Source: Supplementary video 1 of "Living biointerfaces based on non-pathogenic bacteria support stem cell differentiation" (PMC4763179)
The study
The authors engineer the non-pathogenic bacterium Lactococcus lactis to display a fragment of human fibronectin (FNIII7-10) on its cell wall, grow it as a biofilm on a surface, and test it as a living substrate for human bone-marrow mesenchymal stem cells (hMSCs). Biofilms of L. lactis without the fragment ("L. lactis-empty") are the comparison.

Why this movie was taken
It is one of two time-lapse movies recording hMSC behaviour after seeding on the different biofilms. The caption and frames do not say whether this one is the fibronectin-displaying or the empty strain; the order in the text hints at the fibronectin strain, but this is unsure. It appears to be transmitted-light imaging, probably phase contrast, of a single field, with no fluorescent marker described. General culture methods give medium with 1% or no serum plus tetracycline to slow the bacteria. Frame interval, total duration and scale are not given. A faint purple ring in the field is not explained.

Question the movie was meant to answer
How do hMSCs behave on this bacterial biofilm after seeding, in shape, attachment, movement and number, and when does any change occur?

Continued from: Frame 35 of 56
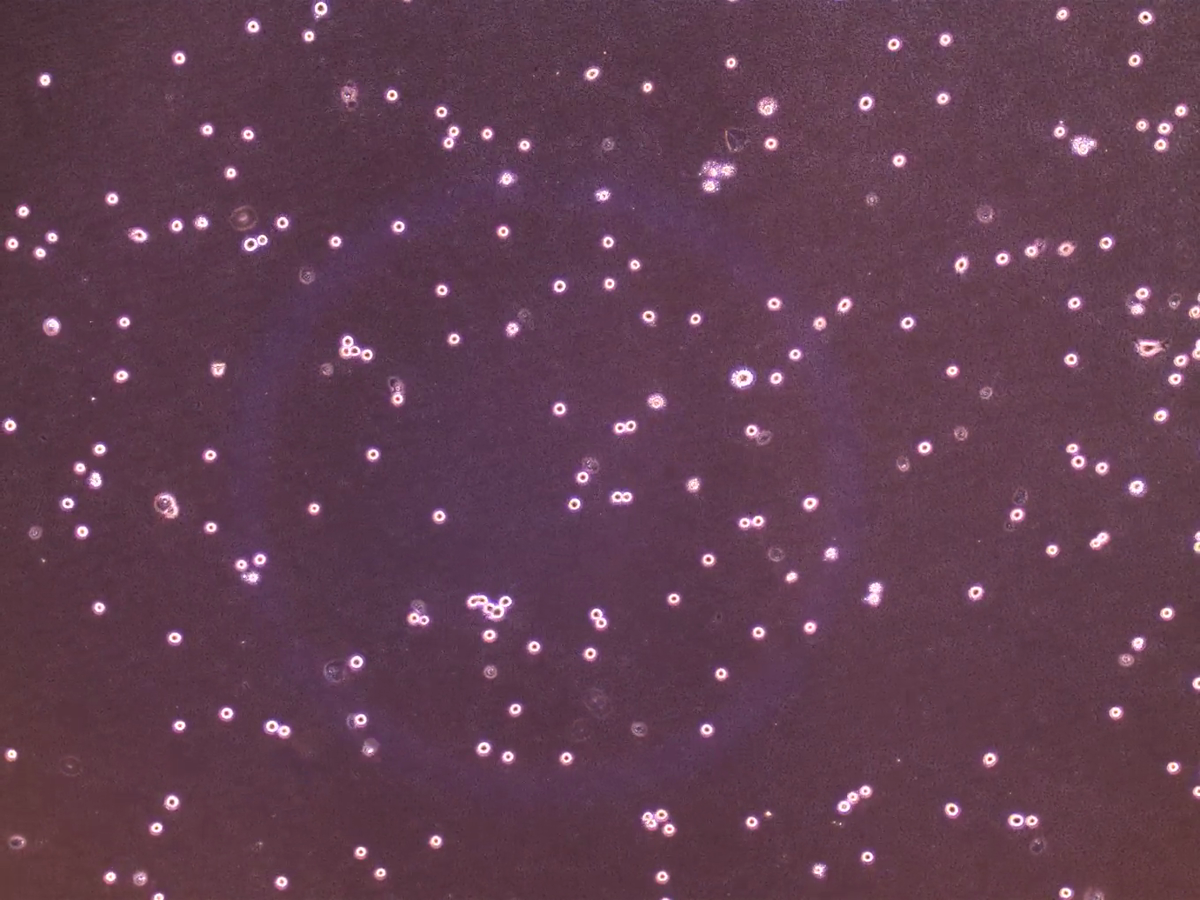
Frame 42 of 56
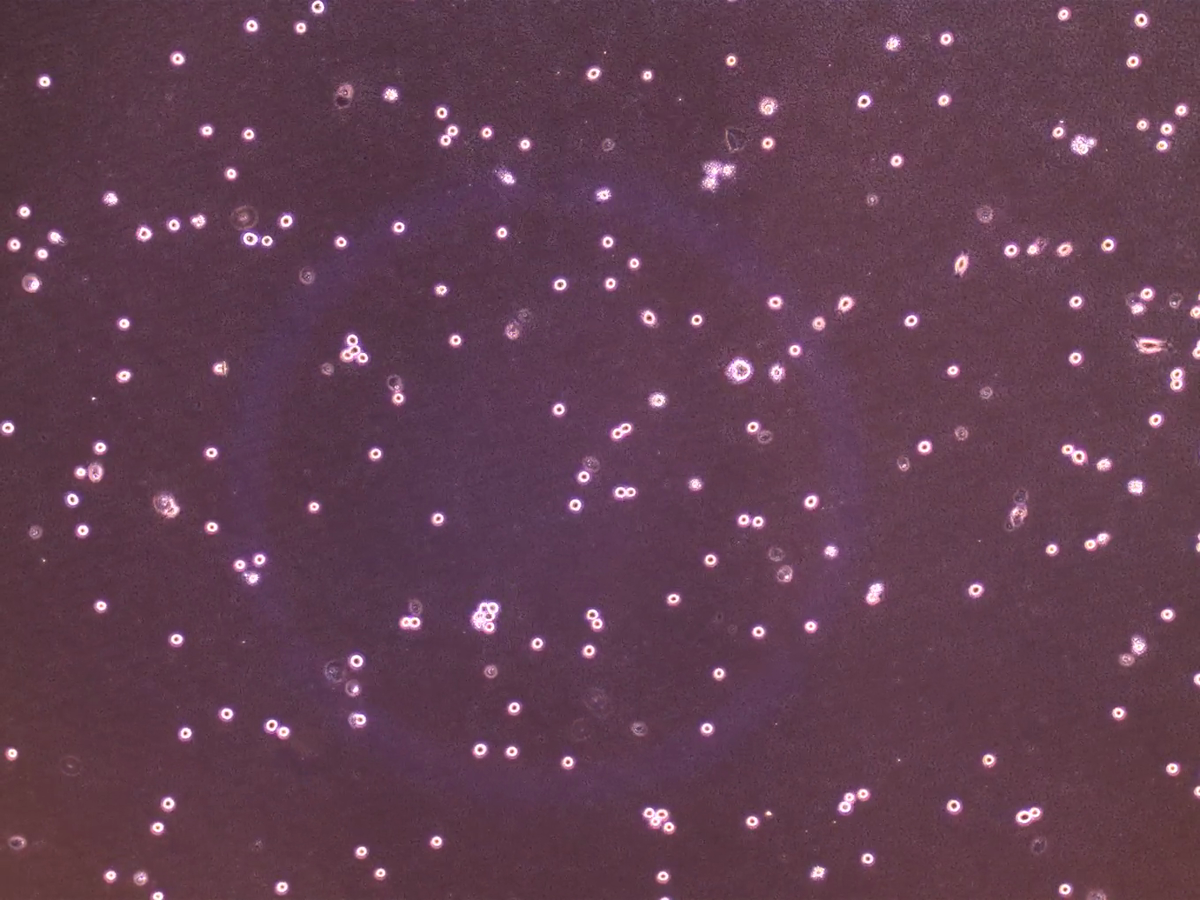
A very few stem cells are attached and polarised, while blebbing and probable death continue in others. The spread cell near the cluster at the field's edge lengthens to about two and a half round-cell diameters, with thin phase-dark processes at both ends. Its centre hardly moves, so its ends are probably pulling against each other through integrin-actin links. A second cell, earlier oval, becomes a pointed spindle with dark tips. This is real but rare spreading; most cells are still round.

Lengthening alone does not show attachment. Late in the interval a round cell beside a dim disc also elongates, but it turns granular and loses its bright halo as it does so, which fits dying. One knobbly cell likewise elongates, then becomes a granular disc with a weak halo, and at least two smooth cells also lose refractility. The largest cell's scalloping now surrounds its rim, and its neighbour has roughened, consistent with progressive cortical failure.

The cells of one open row fold together and gather in a nearby single cell, forming a compact clump. Drift and growing cell-cell adhesion could both contribute. Some discs still drift several diameters, so they remain loosely held.

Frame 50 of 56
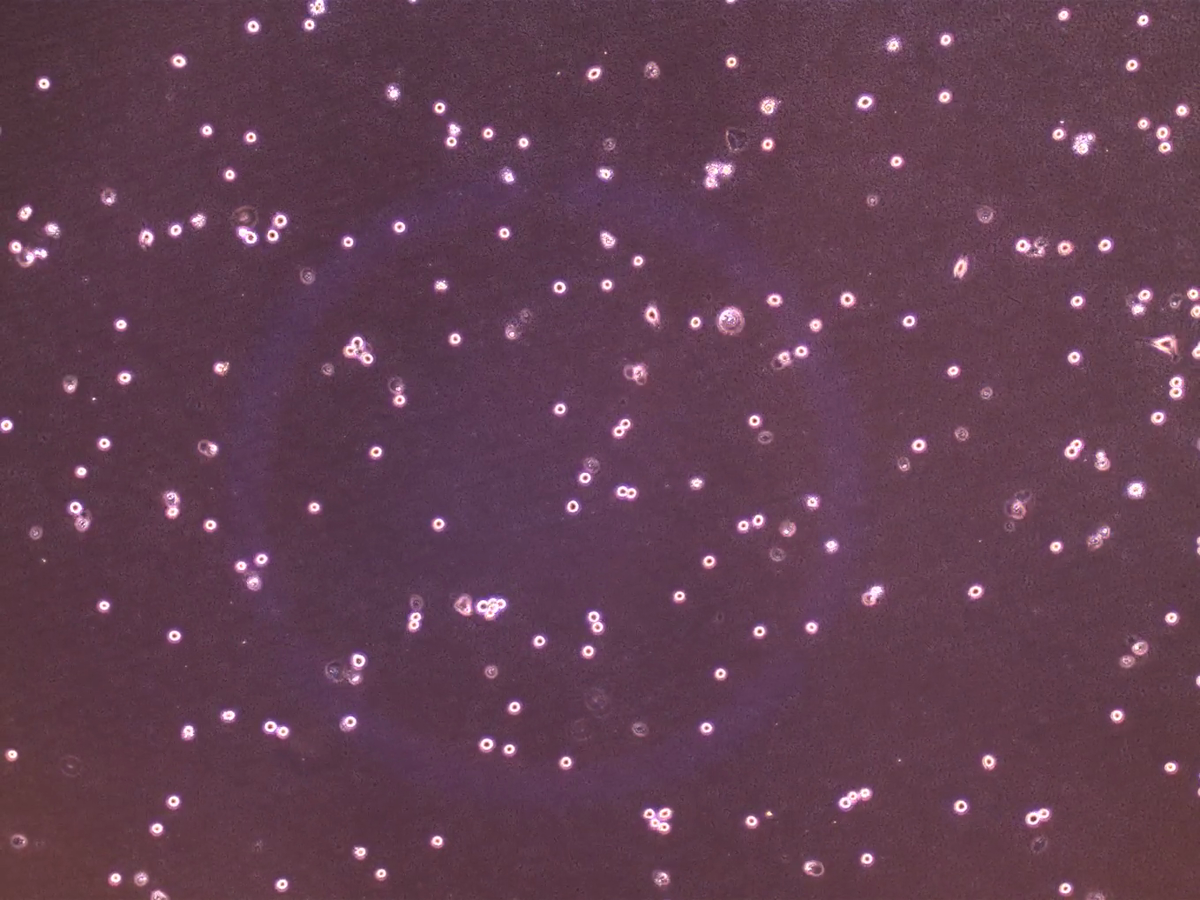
Death is still claiming stem cells one by one, but a small minority keep attached shapes. The spread cell near the field's edge stays long through frame 47, then by frame 50 is a triangle with a broad front and a tapered tail, and its body has moved about one round-cell diameter along its own axis. This is the nearest thing to a crawling step so far, though one end letting go and recoiling would look the same. One spindle persists, and the oval cell near the largest one is now pointed at both ends, while another tapered cell rounds up.

The lengthened cell beside the dim disc becomes rounder and stays granular, as expected of a dying cell. The largest cell keeps a scalloped rim until the last step, then appears as a smoother, granular disc with a weaker halo; its blebs have probably merged or collapsed as the membrane failed. A nearby cell first pushes out a bulge, then becomes an irregular, poorly refractile mass. Many changes appear together in that last step, which also shows unusually large change in the companion film, so a longer gap between images is likely.

The compact clump opens into a row and separates from a granular cell at its side, which weakens the earlier suggestion of growing cell-cell adhesion. Most cells remain round, bright and unspread.

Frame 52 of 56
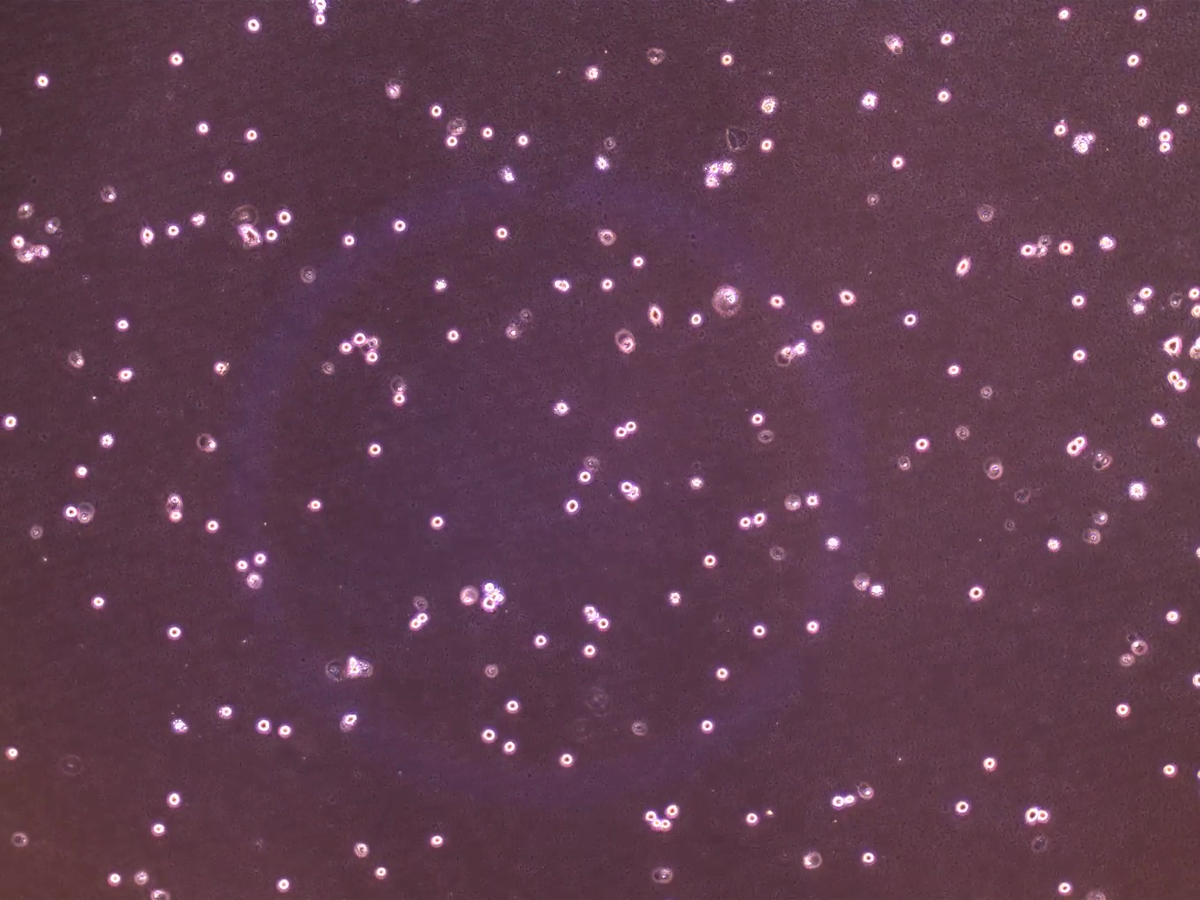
Blebbing and probable death now outnumber attachments, and the best-spread stem cell has let go. The three-cornered cell near the field's edge has withdrawn its tail and processes into a compact, nearly rounded body, and one spindle has shortened, though the pointed cell near the largest one keeps its outline. The integrin bonds holding those ends were probably too few or too weak to last, or contraction at the start of death pulled them off.

Several smooth single cells become knobbly, as does one member of at least two pairs while its partner stays round. Other cells, including some already knobbly, fade to granular discs, and the granular cell beside the clump becomes a smooth, rounded disc, probably as blebs merge and the membrane leaks. Many cells change at once, but this is one image step, and the companion film also changes unusually much across it. A longer gap between images would explain that without a sudden shared stress, although bacterial acid or nutrient depletion could still be adding to lost anchorage.

The clump folds compactly again, confirming its contacts are hinge-like. Many cells still remain round and bright.

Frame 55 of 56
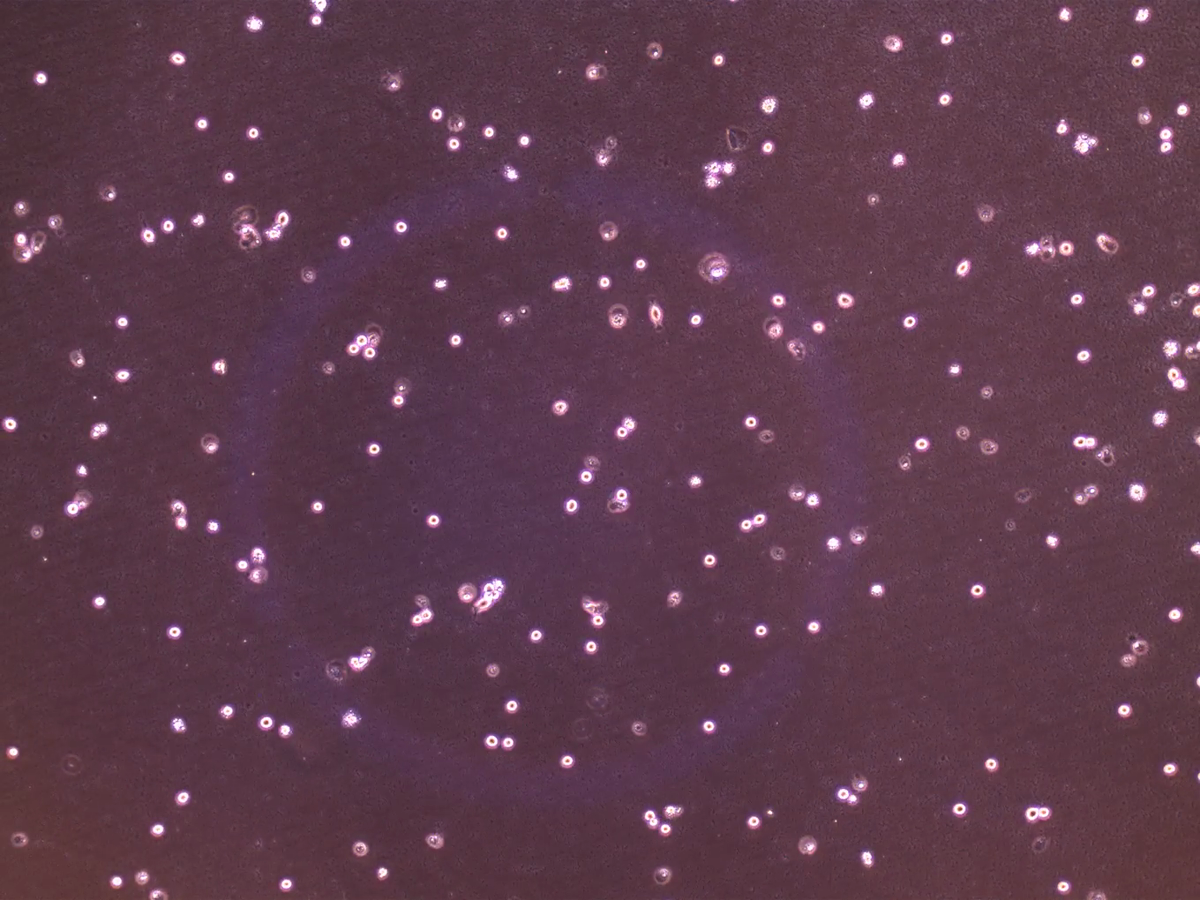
Stem cells keep dying without spreading, mostly through blebbing followed by loss of refractility. Two already knobbly single cells fade to granular discs, as do a smooth single cell and one member of a tight pair, while its partner stays bright. Two touching cells separate and both dim, and one of a row of three collapses into a folded, granular mass. The swollen largest cell still holds a bright, off-centre body inside a pale rim, probably condensed contents within a ballooned membrane.

The once-spread cell near the field's edge has turned knobbly. Its sequence of extending, letting go, rounding and blebbing suggests that attachment failed before death began, though early death could itself have caused the release. The pointed cell near the largest one has become slimmer and sharper, so limited attachment persists; a clump member has also elongated, but its folded, granular body fits dying as well. Neither has a broad lamella.

These changes span a single image step, so their order and synchrony within it cannot be judged and they give no case for a field-wide event. Many cells remain round, bright and nearly stationary, while a disc drifts away from its neighbour.

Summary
Human mesenchymal stem cells need integrin-ligand bonds, coupled to actin, to flatten, pull and crawl. At frame 1 nearly all are round and refractile on the biofilm, with a few dim discs. About half then drift more than a cell diameter in one image step, in a shared direction that fits a current rather than crawling. Movers fall to a fifth by frame 6 and about one in twenty by frame 9. Cells that stop rarely start again and stay unspread, so they are probably caught by a few weak or nonspecific bonds.

From frames 9–21 some cells become lobed or knobbly, probably by blebbing. By frame 28 blebbed cells begin fading to granular discs, and some smooth cells fade too, consistent with death and membrane leakage. This continues cell by cell to frame 55. One cell does spread: it grows corners at frames 23–28, extends thin processes, lengthens to about two and a half diameters by frame 42, shifts one diameter by 50, retracts by 52 and blebs by 55. One or two others become spindles.

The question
Most cells never spread or crawl. They drift at first, are held by about frame 9 and stay round. Shape change begins around frames 9–21, probable death is clear from frame 28, and rare, mostly short-lived attachment runs from frames 23–28 onward. Total number, counting discs, changes little, but smooth round cells fall by about a quarter, mostly after frame 35. The faster loss after frame 47 is partly a sampling effect: the film holds only 23 distinct images, and the last three steps show unusually large change in both films, so those gaps were probably longer.

In the companion film many cells are already flattening at frame 1, about 60% of the smooth round forms are gone by frame 14, and stellate and spindle cells fill the field, some rounding up later. Elsewhere, blood stem cells bind *L. lactis* displaying FNIII7-10 more strongly than empty biofilm, which holds them no better than glass (PMC11469072). This film is therefore probably the empty strain, though neither film is labelled and a failed display or stressed cells could look alike.

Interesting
1. Cells stop drifting without spreading (frames 1–9). The few movers still cover about two diameters per step while fewer cells move, which favours capture over a slackening current. Holding without flattening could mean the mat is sticky but gives too little integrin signal. Confidence is moderate. Inert beads, controlled flow and RGD- or α5β1-blocking reagents would test it.

2. Death is staggered: one cell of a pair can fade while its partner stays bright (frame 35), and some cells bleb first while others fade directly. Poorly attached mesenchymal stem cells can die by anoikis (PMC4333334), and lactic acid from *L. lactis* harms them (PMC7061548). I am fairly sure of the staggering, less of the cause. Caspase-3/7 and propidium iodide imaging, buffered medium and killed biofilms would separate these.

3. The best-spread cell lets go before it blebs (frames 50–55). Losing its few adhesions may have removed its survival signal, or early death may have pulled it off. Confidence is low from one cell. Live paxillin and caspase reporters would give the order.

